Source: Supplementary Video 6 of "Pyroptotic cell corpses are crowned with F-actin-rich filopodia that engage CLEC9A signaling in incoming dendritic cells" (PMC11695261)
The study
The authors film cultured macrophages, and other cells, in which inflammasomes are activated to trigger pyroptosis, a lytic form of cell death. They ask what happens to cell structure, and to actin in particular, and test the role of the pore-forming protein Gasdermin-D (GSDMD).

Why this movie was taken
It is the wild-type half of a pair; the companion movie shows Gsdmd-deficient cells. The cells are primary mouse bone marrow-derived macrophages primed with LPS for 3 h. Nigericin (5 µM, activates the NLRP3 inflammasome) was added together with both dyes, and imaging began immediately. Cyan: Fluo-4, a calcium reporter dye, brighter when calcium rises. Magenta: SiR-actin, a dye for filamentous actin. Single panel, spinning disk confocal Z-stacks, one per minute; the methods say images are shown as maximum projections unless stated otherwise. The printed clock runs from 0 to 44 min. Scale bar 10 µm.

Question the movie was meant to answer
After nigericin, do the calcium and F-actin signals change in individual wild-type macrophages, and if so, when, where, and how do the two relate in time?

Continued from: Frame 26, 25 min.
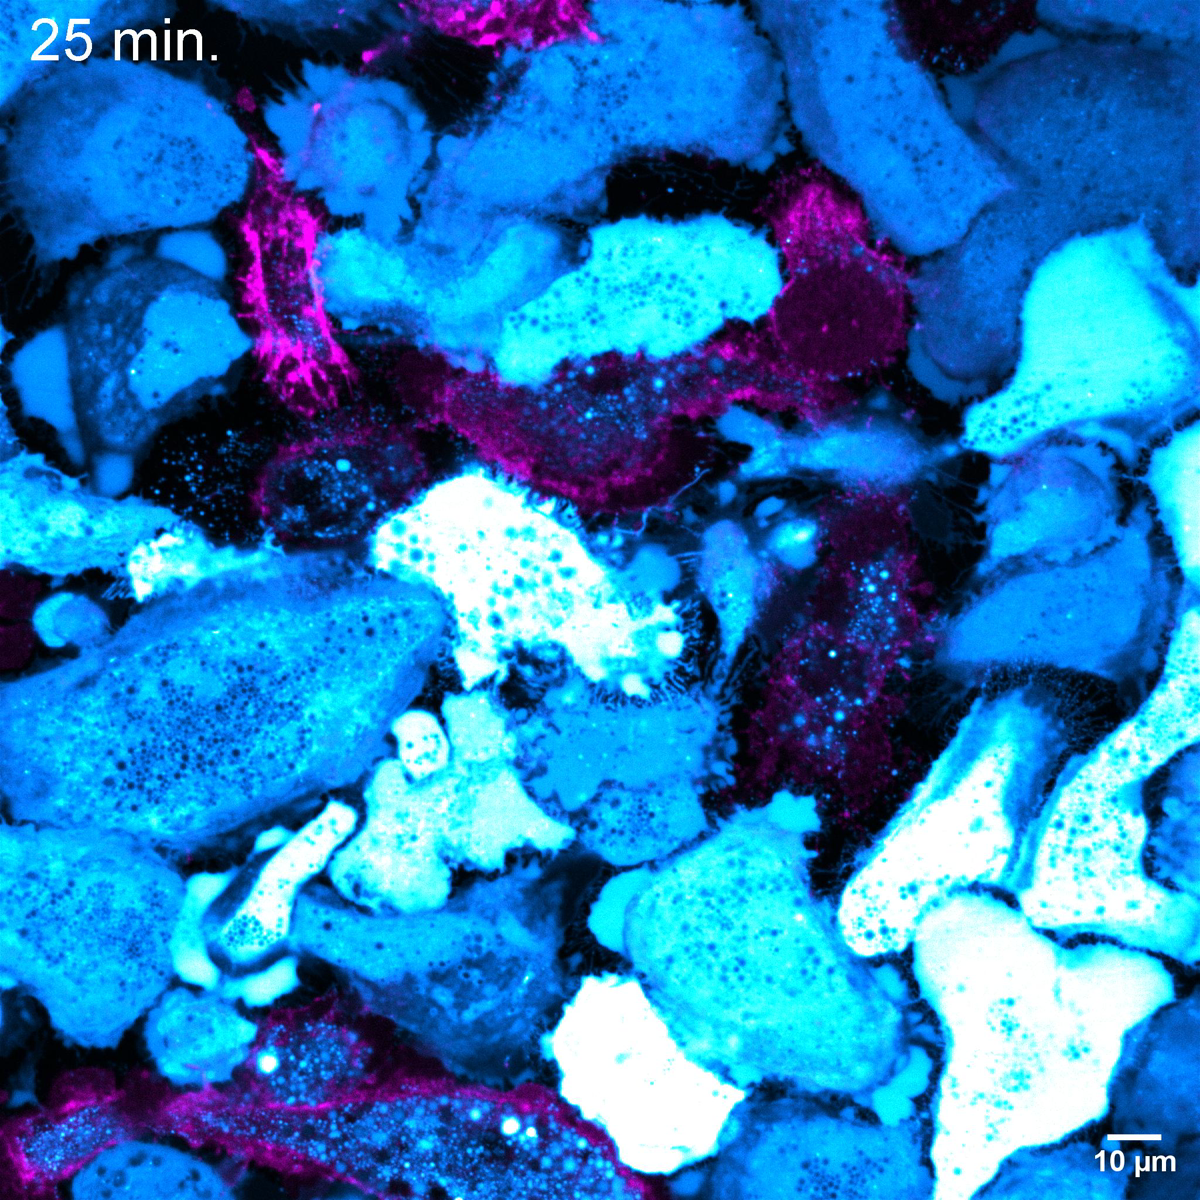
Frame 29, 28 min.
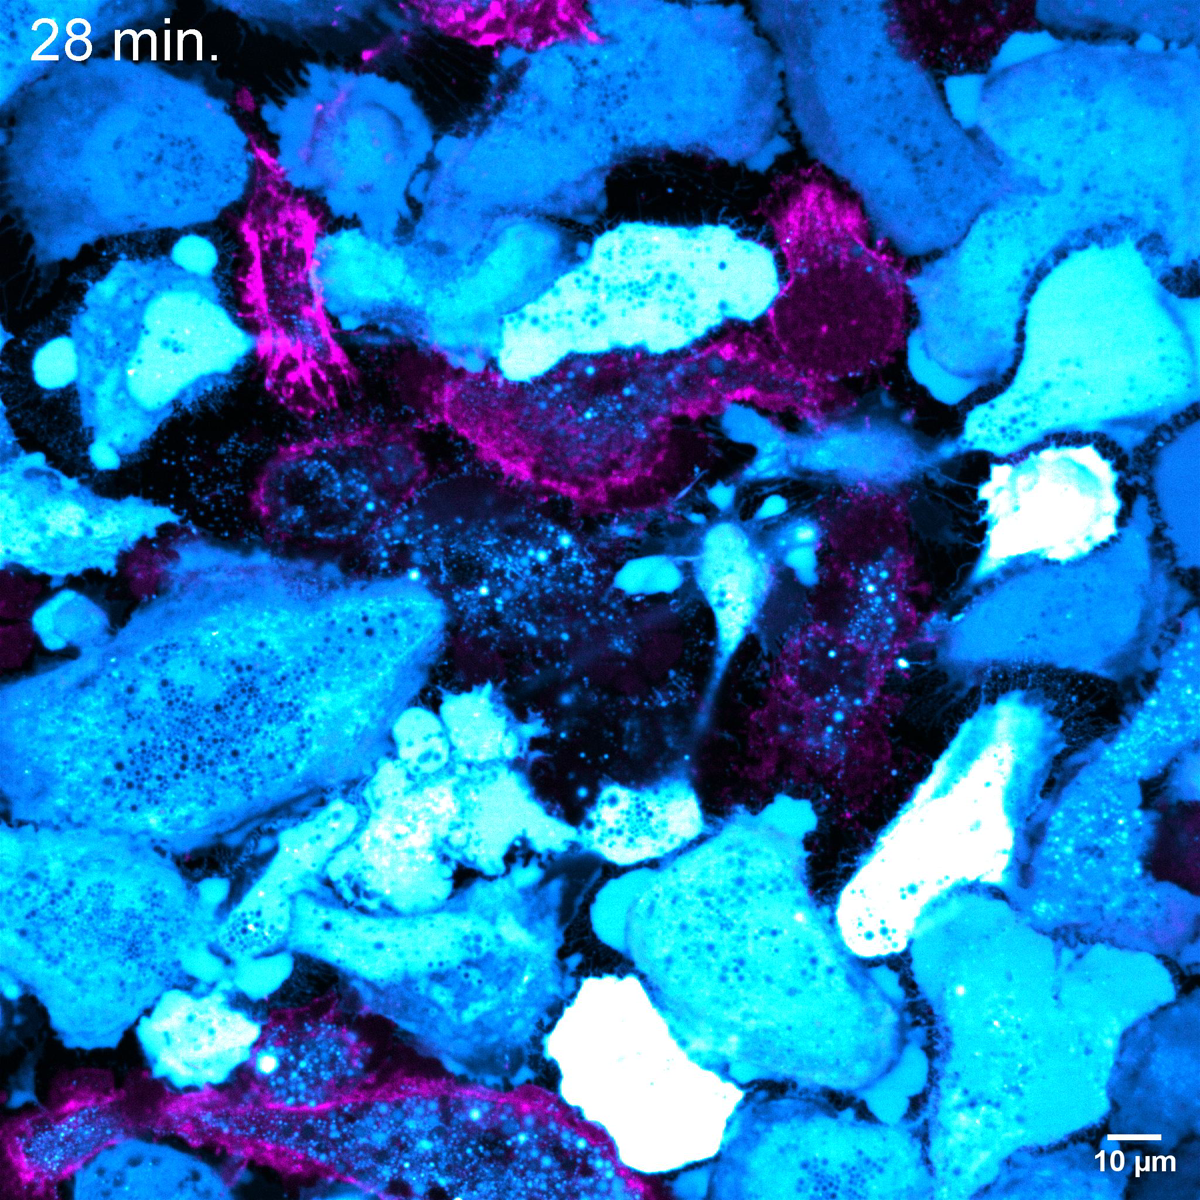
The polygonal macrophage now loses its membrane barrier. Its Fluo-4 dips at 26 min as puncta emerge, drops sharply at 27 and leaves mostly puncta by 28, so its shape change preceded dye loss by a few minutes. The fringed cell beside it, already dimmer at 25 min, empties by 27. If it is one of the fringed cells I noted dimming, slow leakage fits better than recovery. A small cell beside the large vacuolated macrophage also empties between 26 and 28 min. In it and in the polygonal cell SiR-actin is faintly readable at 27 min while some diffuse Fluo-4 remains, so label starts to enter during the leak but builds slowly. A long cell at the field's edge is leaking too, while the three-pointed cell and rod-shaped cell dim without emptying.

In a lobed, vacuolated cell calcium rises at 22-24 min, dips at 25 and surges at 26; its lobes then round up and shrink, suggesting loss of cortical support, as fine spikes spread around it. By 28 min the small ruffled cell, now rounder, flares again and several others brighten, including one touching the emptied fringed cell. ATP released by dying neighbours might contribute, but these cells may simply be reaching their own thresholds.

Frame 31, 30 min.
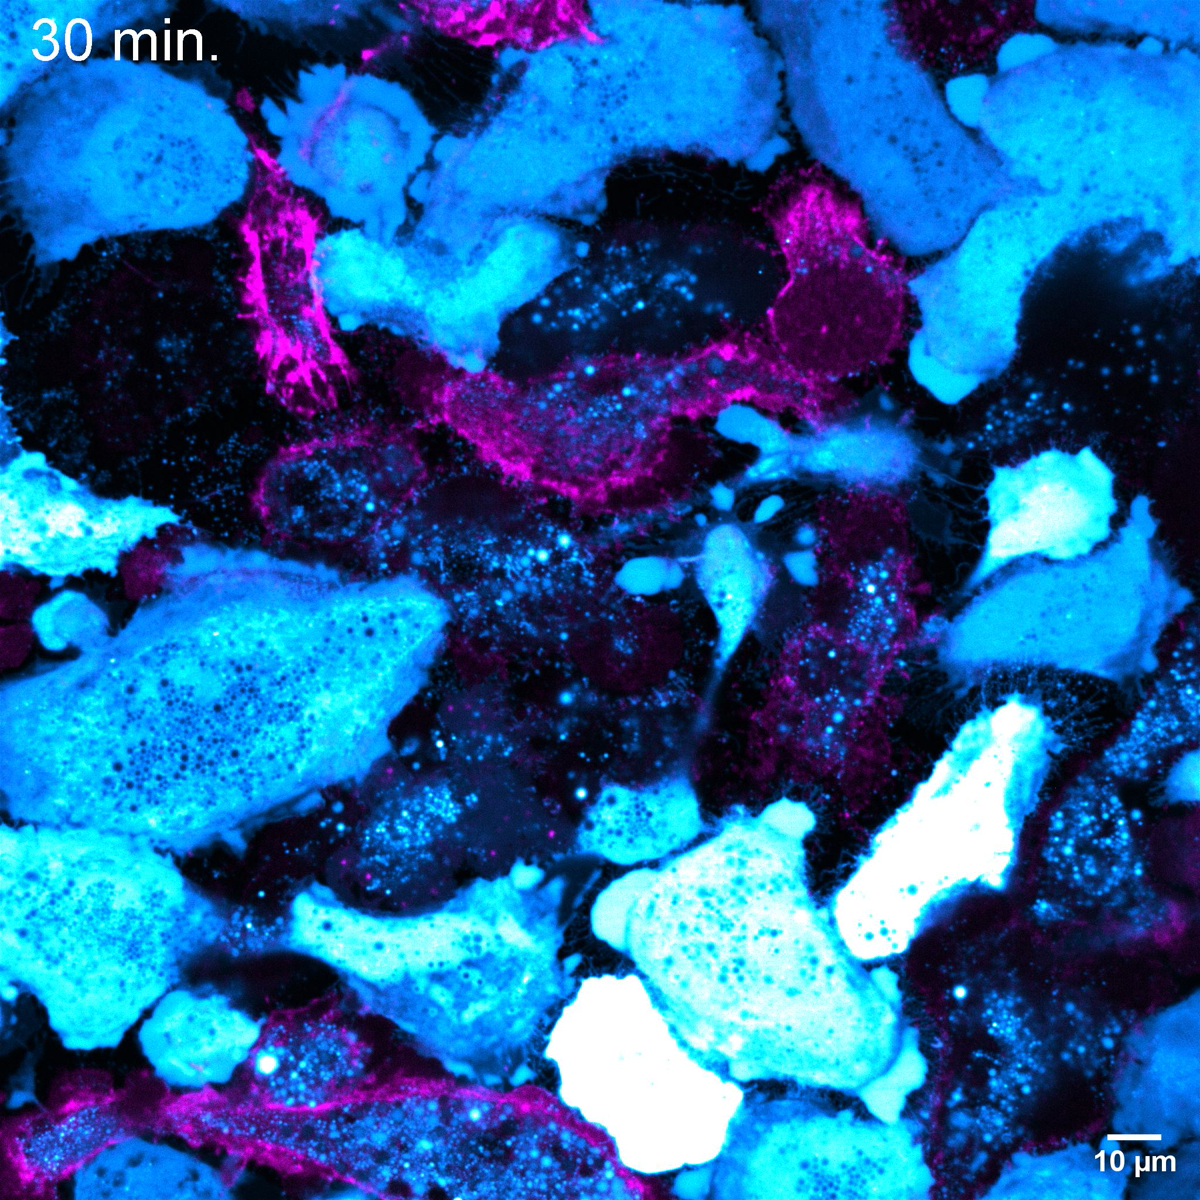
Membrane failure now outpaces new calcium entry: at least seven macrophages lose most of their diffuse Fluo-4 within two minutes. The cell with detached-looking round lobes empties almost completely by 29 min, as does a broad, three-cornered cell. The bright elongated vacuolated cell and a wedge-shaped neighbour first dim evenly at 29, then leave puncta by 30. That even dimming suggests dye escaping from a shared cytosol. The rod-shaped cell, which had pulsed before staying bright from 24 min, is empty by 29, so recovering from an early calcium pulse did not save it.

In a cell with clustered lobes, one lobe darkens before the body, so lobes are probably partly sealed off and can fail separately.

A sustained calcium-high phase precedes these collapses. The three-cornered cell was near-maximal from about 22 to 27 min, and a cell at the field's edge was also bright until 27; both were already leaking when they looked dimmer at 28.

Newly emptied cells show little SiR-actin, mostly faint at margins, so the label still accumulates much more slowly than Fluo-4 escapes. Meanwhile a large vacuolated cell brightens, while another stays near-maximal without emptying.

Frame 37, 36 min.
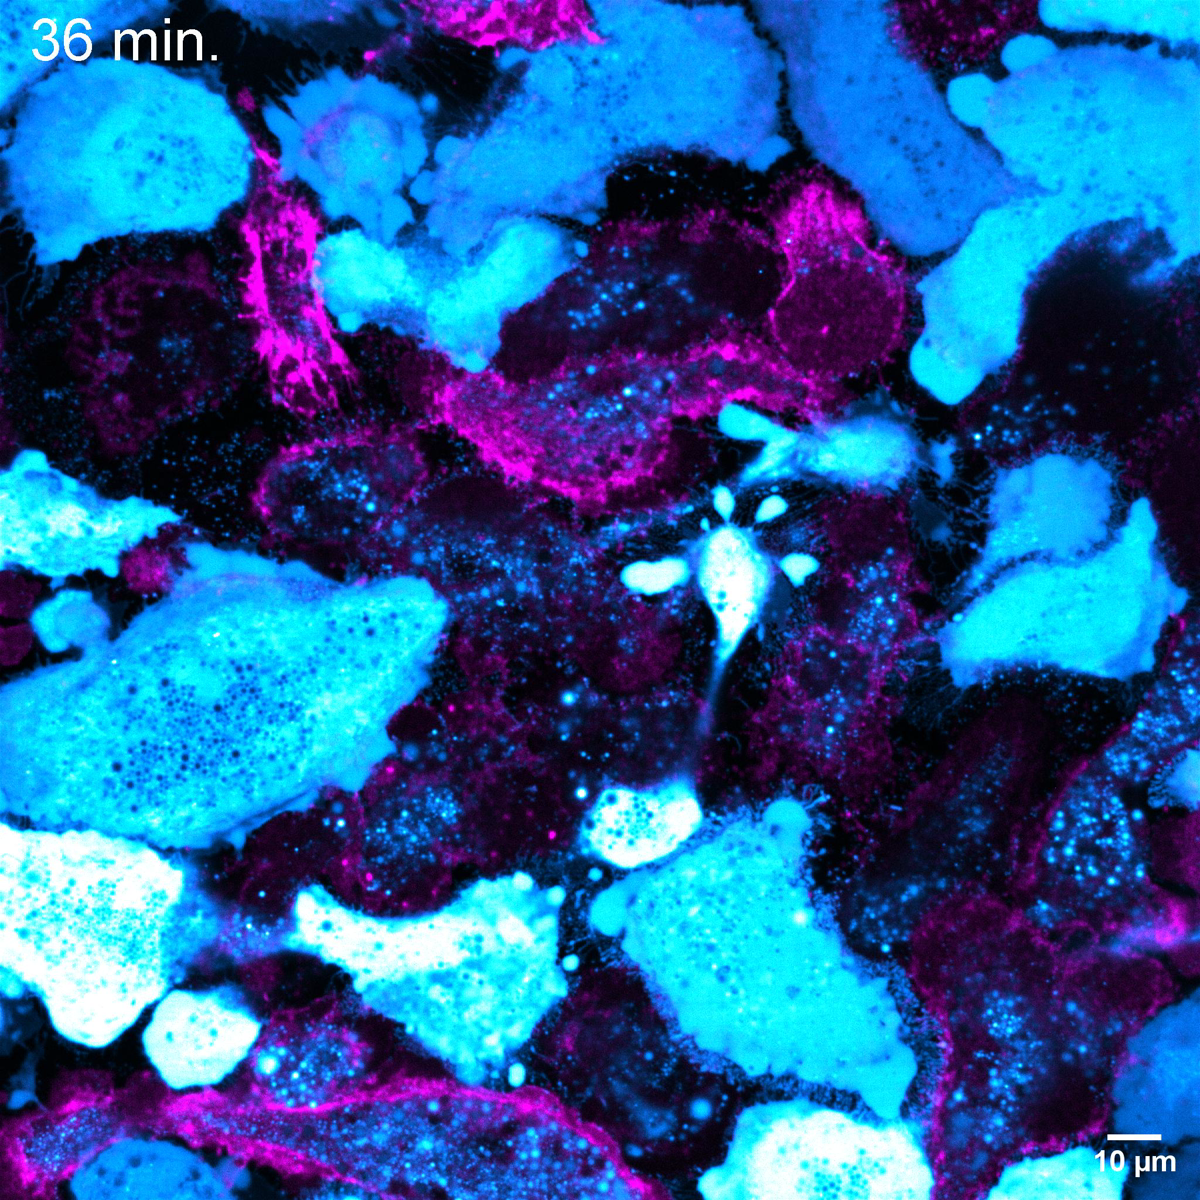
Calcium entry and barrier failure continue cell by cell, and the sequence is clearest in the large vacuolated macrophage. Its Fluo-4 is highest from 31 min and its body stays largely smooth-edged until 34; at 35 a dense fringe of fine spikes and beads extends 2-4 µm into space that was dark a minute before, and the dye dims evenly by 36. Because the body had not pulled back before the fringe appeared, the spikes are probably filopodia-like protrusions rather than retraction fibres, with some shed membrane possible. Remodelling of the cell edge again just precedes leakage. Two neighbours that were already saturated dim at 32 min and empty by 34.

The small rounded cell shows that a fall can be reversible: it dims at 31-32, flares again at 33, grows spikes at 35 and dims at 36. Regaining full brightness means it kept much of its dye, favouring calcium extrusion, membrane repair or pores that close. The cell with satellite lobes also fluctuates.

Cells emptied by 30 min now show more SiR-actin, along margins and in a faint mesh, while the latest remain barely labelled. This slow build-up still cannot separate dye access from F-actin change. Several lower macrophages newly reach maximal Fluo-4.

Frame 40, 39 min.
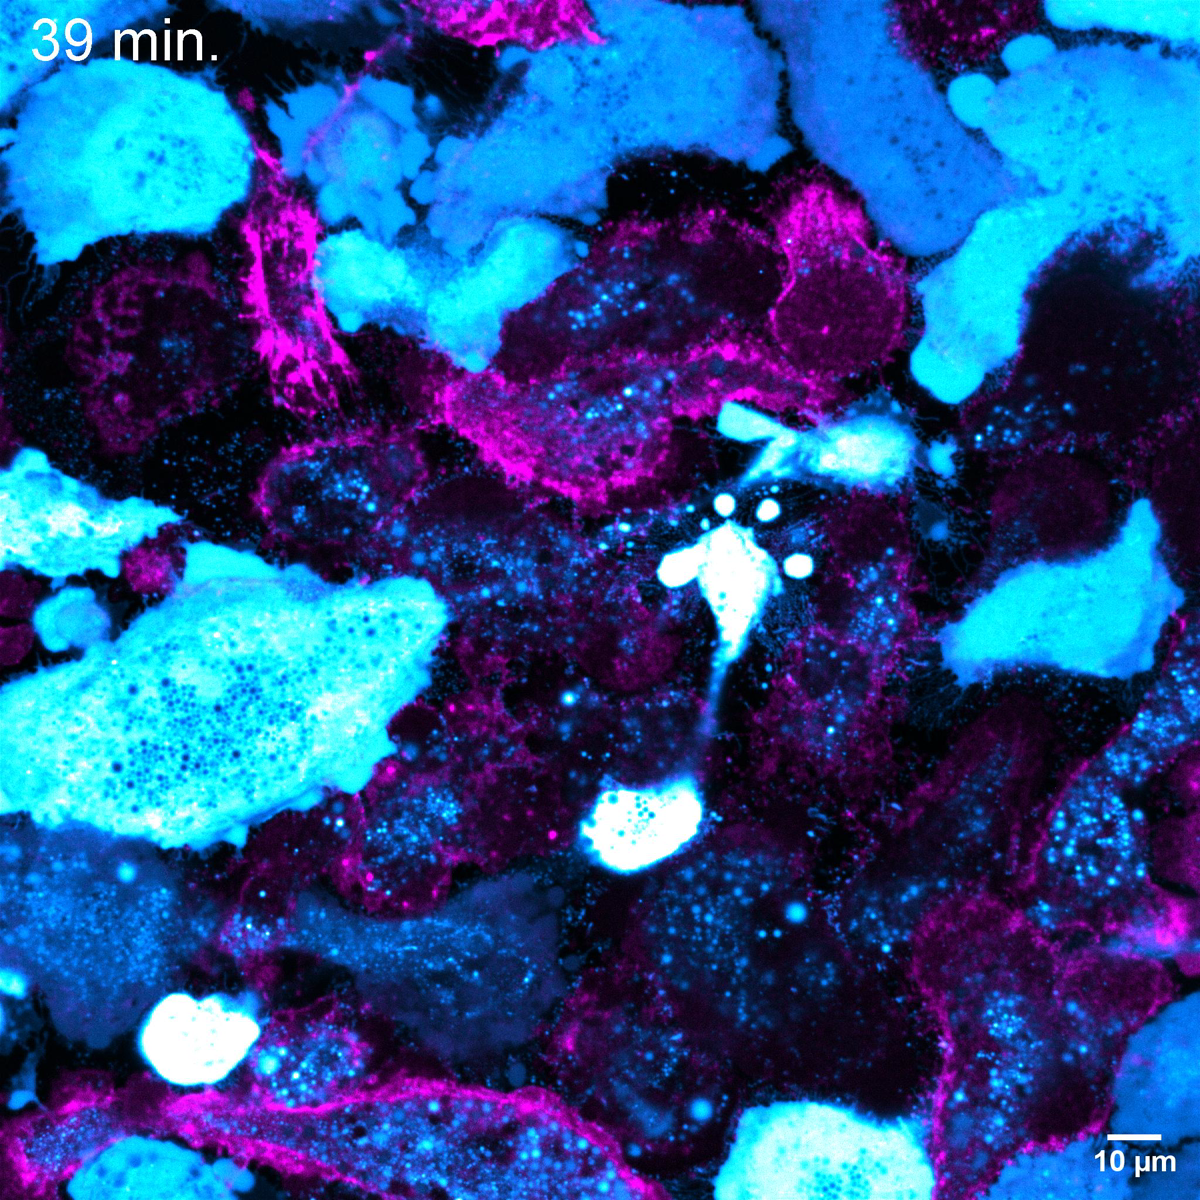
Pore-driven leakage probably finishes in cells that were already calcium-high, at clearly different rates. The large fringed macrophage loses most of its diffuse Fluo-4 between 36 and 37 min, and its puncta are nearly all that remain by 38. Its rounded lobes dim together with the body, so they still share its cytosol, whereas spikes at its upper margin keep their dye, suggesting that these were already sealed off. Two saturated lower macrophages instead fade over about three minutes, fitting a more limited leak.

The small rounded cell that had dimmed and flared again now empties between 36 and 37 min. Its earlier recovery was therefore temporary: extrusion, repair or pore closure could at most have delayed its failure.

These cells still show little SiR-actin, only a faint label over the small rounded cell, so F-actin remains hard to read during emptying itself.

Other cells keep their barrier: the large vacuolated macrophage brightens steadily as its margin becomes more lobed, and three small cells stay saturated. Sustained high calcium therefore does not fix when the membrane fails. Several upper macrophages change little, probably still below their threshold.

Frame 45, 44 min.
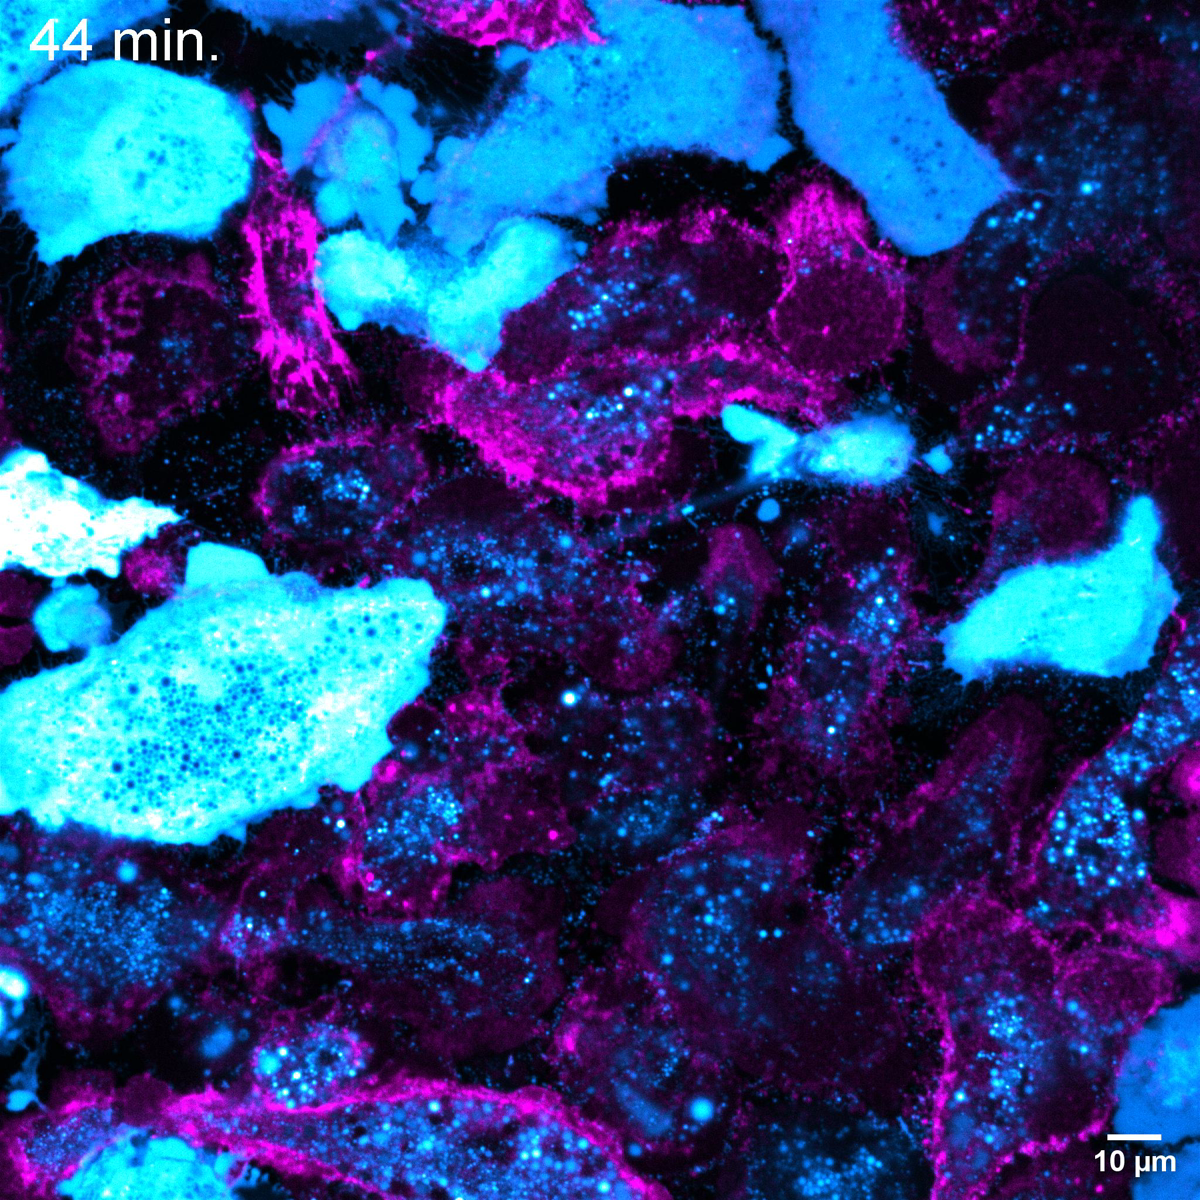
Barrier failure now reaches the small calcium-high macrophages: all three that stayed saturated until 39 min lose their diffuse Fluo-4 within about three minutes. The cell with satellite lobes and the rounded cell joined to it by a thin process dim in step, perhaps because they share cytosol. The satellite lobes behave separately: one drops at 40 min, ahead of the body, and keeps a reduced signal to the end, while two others hold their dye as the body empties and fade over the next two minutes. Another dims with the body. This supports the idea that some were sealed off. The large upper macrophage dims evenly, then leaves puncta by 42 min, and a cell at the lower edge empties by 44.

In the satellite-lobed cell, SiR-actin is readable at 41 min while some Fluo-4 remains, as in earlier leaking cells. That again tracks permeability and could reflect dye entry.

A spindle-shaped cell beside it saturates from 39 min and dims by 44 without emptying, an edge cell newly saturates, and the large vacuolated cell and several upper neighbours keep their barrier. At the end, macrophages span every stage: calcium typically rises first, dye escapes, and SiR-actin enters around that time and accumulates afterwards. Gasdermin-D's role needs the companion movie.

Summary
Nigericin's potassium/proton exchange is known to activate NLRP3 and lead to gasdermin-D pores; the movie shows only the later calcium, dye and actin signals. At 0 min the LPS-primed macrophages hold dim, diffuse Fluo-4 and almost no SiR-actin. Nearly all brighten gradually at first, probably largely from dye loading. Cells then flare one by one, as expected if each crosses its own threshold, and some pulse before a sustained rise. The narrow spiky cell empties by 7 min. The elongated cell flares at 9-10 and empties by 15, the oval one flares at 13 and empties by 21, and the polygonal one peaks at 22-23 and empties by 28. A wave of failures follows at 28-30 min, and others continue to 44. Many cells become lobed or sprout fine spikes a few micrometres long before diffuse Fluo-4 escapes, leaving puncta. SiR-actin becomes readable around the time of the leak and then strengthens for many minutes along the margins and processes of the remains, which largely keep their footprint. Several macrophages still hold their dye at 44 min.

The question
The movie answers this partly. The order is clear: in most cells followed through emptying, Fluo-4 rises throughout the cytoplasm, stays high for a few to more than ten minutes, then collapses. SiR-actin is first readable during or just after the collapse, and in the compact cell's fringe as early as 13 min; very bright Fluo-4 masks it before that, so an earlier start inside calcium-high cells cannot be excluded. Compare the compact, elongated and oval cells at 13 and 25 min, and the polygonal cell at 25 and 36. SiR-actin accumulates at borders and spiky processes, strongest in the early-dead cells at 36 and 44 min. F-actin therefore persists in these remains, but whether it increases is unresolved, because the dye labels intact cells poorly and its signal tracks permeability. The final Fluo-4 fall reports leakage, not recovery. In the companion film of Gsdmd-deficient cells, Fluo-4 also climbs slowly, but no cell loses it over 44 min and SiR-actin stays almost absent; this supports dye loading early on, and suggests that leakage and the strong labelling need GSDMD, from one field each. Calcium's causal role is not tested here.

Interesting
First, calcium-high cells sprout fine spikes minutes before they empty, into space that was dark a minute earlier and without the body first pulling back (compact cell 10-11 min, polygonal 24, large vacuolated 35). These are probably filopodia built during dying rather than retraction fibres. The authors' other films agree: spikes grow on PLCδ-PH-GFP macrophages before the membrane signal breaks up, and on a LifeAct macrophage just before its nucleus takes up SYTOX. That calcium drives them is a guess. Calcium chelation or actin inhibitors, with a genetically encoded F-actin probe, would test it.

Second, some satellite lobes kept Fluo-4 after the body emptied, while one dimmed before it and kept a reduced signal (40-44 min). They may be sealed compartments, which is fairly likely. Photobleaching one lobe would test continuity, and a membrane-impermeant dye would time each failure.

Third, the small ruffled, later rounded, cell pulses at 13 and 17 min and dims and flares again by 33, and the rod-shaped cell pulses at 20 min; yet they empty by 37 and 29 min. Recovery can thus be temporary. It could reflect calcium extrusion, ESCRT-driven membrane repair or gasdermin pores that open and close (PMC8748731), but I am unsure, since shape changes also alter brightness. Ratiometric calcium imaging with an ESCRT-III reporter, then ESCRT inhibition, would test it.

